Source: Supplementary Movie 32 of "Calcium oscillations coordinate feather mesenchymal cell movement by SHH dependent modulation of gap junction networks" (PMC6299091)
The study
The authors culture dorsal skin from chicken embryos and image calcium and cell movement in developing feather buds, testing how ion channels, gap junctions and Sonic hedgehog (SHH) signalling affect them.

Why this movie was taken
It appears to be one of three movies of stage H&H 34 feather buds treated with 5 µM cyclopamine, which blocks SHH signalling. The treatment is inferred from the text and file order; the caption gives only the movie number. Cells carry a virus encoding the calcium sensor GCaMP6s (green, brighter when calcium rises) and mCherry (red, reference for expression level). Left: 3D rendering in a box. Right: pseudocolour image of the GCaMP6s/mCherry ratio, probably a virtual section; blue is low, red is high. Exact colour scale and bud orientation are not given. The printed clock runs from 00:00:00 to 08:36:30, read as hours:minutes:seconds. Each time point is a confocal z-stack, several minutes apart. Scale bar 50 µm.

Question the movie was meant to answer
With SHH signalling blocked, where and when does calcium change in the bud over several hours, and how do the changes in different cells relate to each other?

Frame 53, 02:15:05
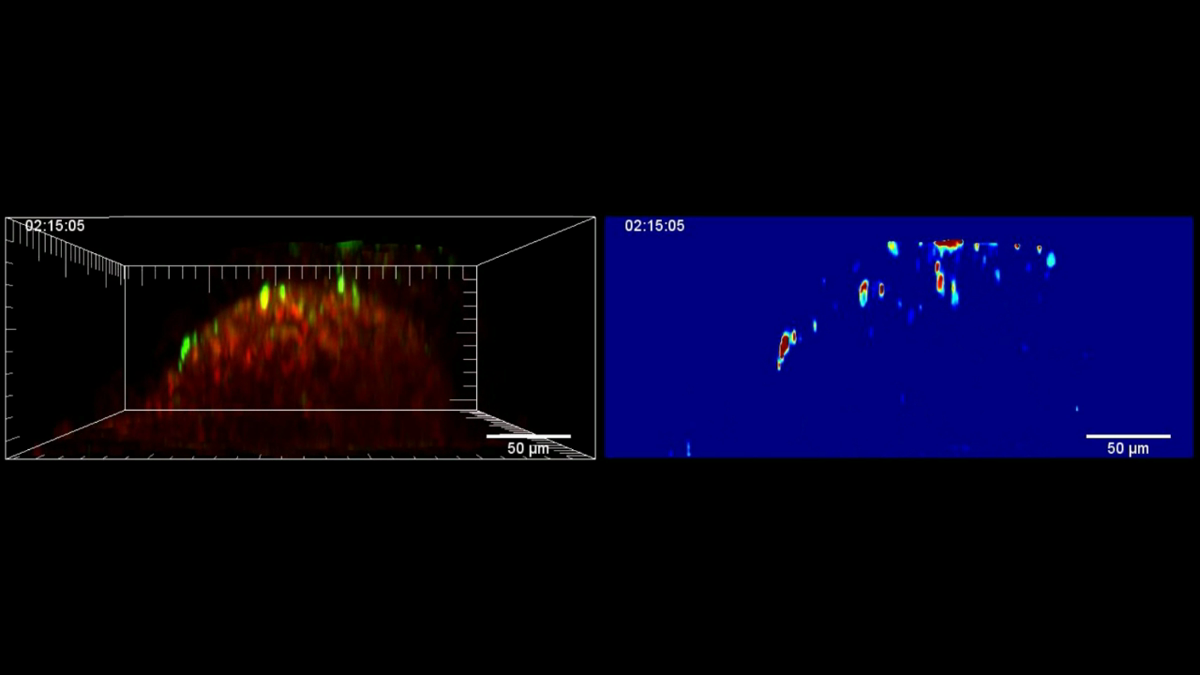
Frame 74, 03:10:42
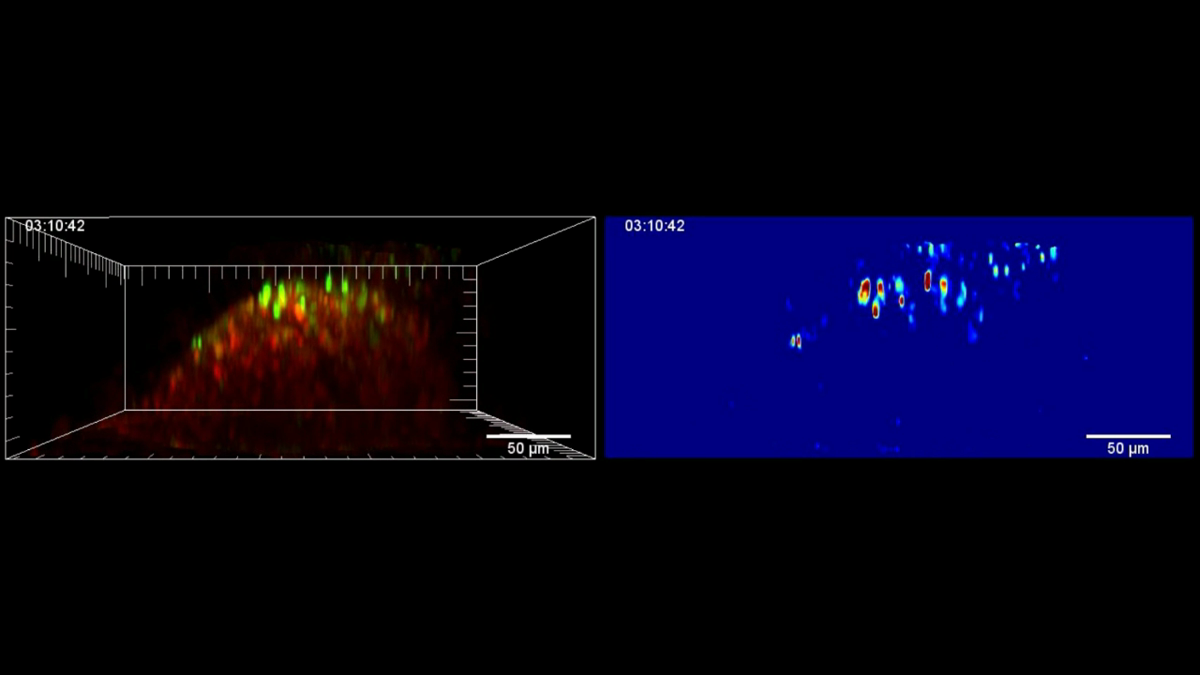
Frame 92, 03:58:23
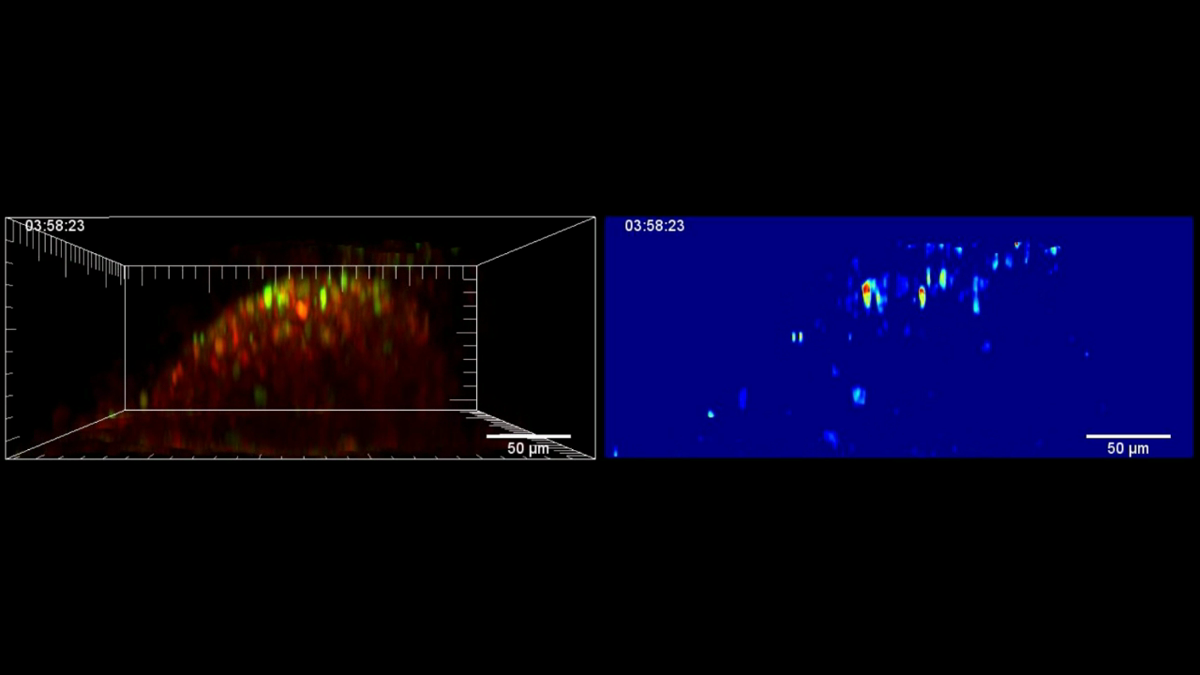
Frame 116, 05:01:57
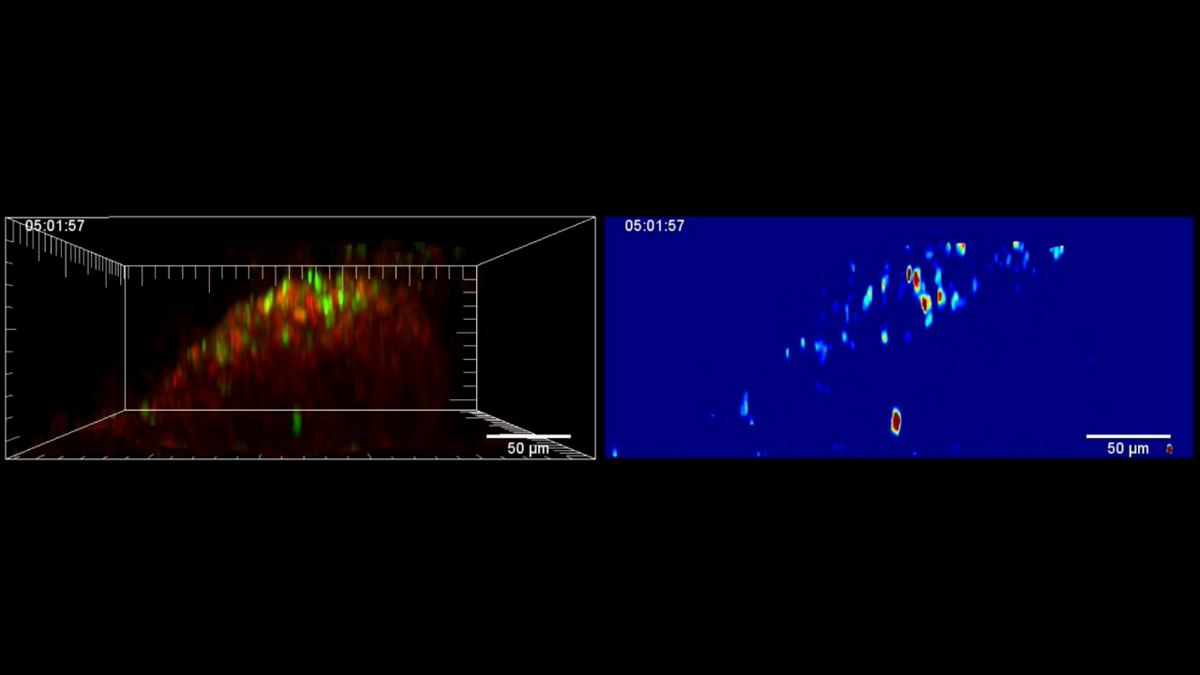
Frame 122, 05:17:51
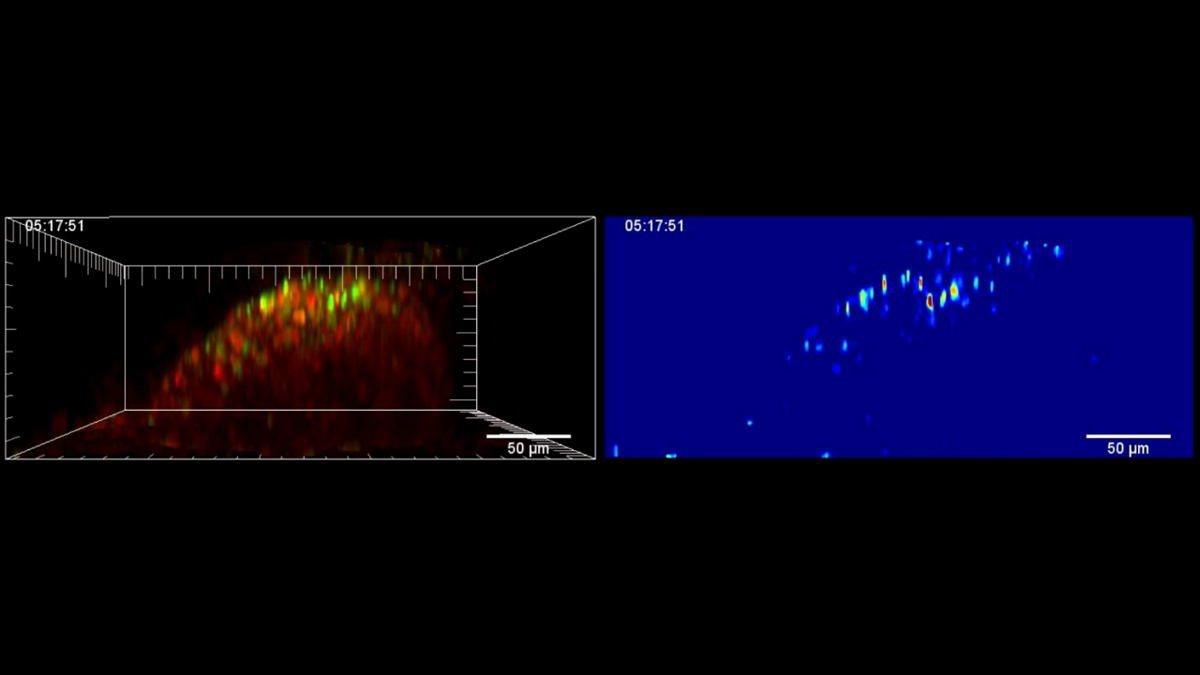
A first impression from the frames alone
Calcium activity is one-sided, and the active flank is the side that spreads. Within the dome, sites outside the apex recur on the sloping flank and its foot. The steep opposite side carries mCherry but shows little beyond weak shoulder signals and the probably epithelial flare at 06:45:15. The active flank is also the one that extends outward, while the other side stays steep. Feather buds have an anterior-posterior polarity (established knowledge), so this could be residual polarity of calcium activity and growth when SHH signalling is blocked (inference). Weaker labelling or poorer optical access on the steep side is the main alternative.

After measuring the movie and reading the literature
With hedgehog blocked, calcium flashes favour bud's front
In one feather bud treated with a hedgehog blocker, calcium flashes in a horizontal section were more numerous in the front half (44 sites against 14), but the sites on the flanks themselves were too few to prove a bias, and the quiet rear side moved outward further than the active side over most of its height.

With SHH signalling blocked, this feather bud does not oscillate as a unit; scattered cells brighten, some for a long time. The question was whether they favour one flank, and whether that flank is the one that grows. Only one cyclopamine bud is available: Movies 32, 33 and 34 show the same one.

The tests that fail come first. On the XZ flanks, away from the apex and at matched mCherry, I count 8 sites on the left and 3 on the right, no more than the larger labelled area on the left predicts (p=1.0). The large difference in active area there, 0.90% against 0.010%, comes from a few persistent cells. Around the apex the sites are equal, 34 and 35, and early in the recording the whole XZ dome favours the right. Rates per labelled cell cannot be measured from rendered movies.

The XY section supports a bias. Of 58 linked sites, 44 lie in the left half, with a left excess at every threshold tried and none along the other image axis. At matched mCherry it is 44 of 53 (p=0.0017 if sites are independent), and the sign holds in all three periods, 7:2, 21:5 and 21:6. So one-sidedness is seen in this bud, but its size is uncertain, and dimmer posterior mCherry contributes.

The growth half fails. At mid-height the active left contour moves out and then retreats past its start, while the quiet right contour advances about 30 µm; XY agrees. Only the low left foot spreads. Lean and drift were not separated.

The paper settles orientation and has the asymmetry on the page. Fig. 7d labels left anterior and right posterior and plots an anterior rise at about 4-7 h with a posterior decline. The text I read mentions only sporadic transients. In the authors' separate tracking, posterior cells have twice the mean displacement of anterior cells (28.03, 14.02), while anterior cells move more anteriorly. This fits a spreading foot, not calcium marking the more mobile side.

The cause is untested. The control begins posterior-biased and spreads forward; whether it ends anterior-biased depends on the axis chosen. Nifedipine leaves almost no activity. Loss of posterior SHH-dependent activity is my inference, at about 45% together with a real bias; expression or optics and chance in one bud remain serious. PMC12136001, opened, blocks SHH in chicken embryos but returned no calcium passage. Because Fig. 7d already plots the difference, interest is low.

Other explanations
1. Expression or optics, about 30%. For: dimmer mCherry on the steep side; XZ site counts match the labelled area; the authors warn that mCherry is often higher anteriorly; equal rates near the surface with the apex included. Against: XY excess at matched red; posterior ROI ratio starts like the anterior and falls.
2. A few cells by chance, n=1, about 15%. For: 8 vs 3 flank sites, persistent cells dominate the area. Against: same sign in three periods of XY.
3. Ordinary forward spread, not specific to cyclopamine, about 10%. For: in the control the left share of active pixels rises from about 17% to 58% with a fixed axis, and the authors report anterior expansion. Against: with a different axis and the apex excluded the control flank stays right-biased throughout (6 left, 20 right matched-red sites; that crop cut the lowest tissue).
4. Drift or lean explains the contour change: plausible for the shape part only, since the bud rises and leans right; not assigned to the calcium bias.

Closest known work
PMC6299091 (source, opened) is nearest: same bud and same anterior-posterior difference plotted in Fig. 7d. What is left as new is only the comment that the bias runs opposite to the early control and that the contour of the quieter side advances more. PMC12136001 (opened by keyword): SHH antagonist sonidegib arrests feather buds in chicken embryos; no calcium passage returned. Not opened, abstract starts only: PMC8214094 (electric current reorients feather buds) and PMC12548847 (calcium in mouse anterior patterning). Six searches returned no other calcium study of SHH-blocked feather buds.

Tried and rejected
- Per-frame detections as events: rejected, persistent cells are counted many times.
- Flank area ratios as the headline: demoted, because the flank site count is only 8 vs 3.
- 'Control becomes anterior-biased late': not robust; sign depends on axis and region.
- 'No early posterior phase under cyclopamine': dropped as a general claim; XY sites are 7:2 left early, but the early XZ dome favours the right.
- First XZ outline joined the panel border; redone. Low-height right edges (scale-bar mask) and apex position (clipped) were not used.
- Right side cut off by the imaging volume: unlikely, background lies beyond the edge in XY and XZ.

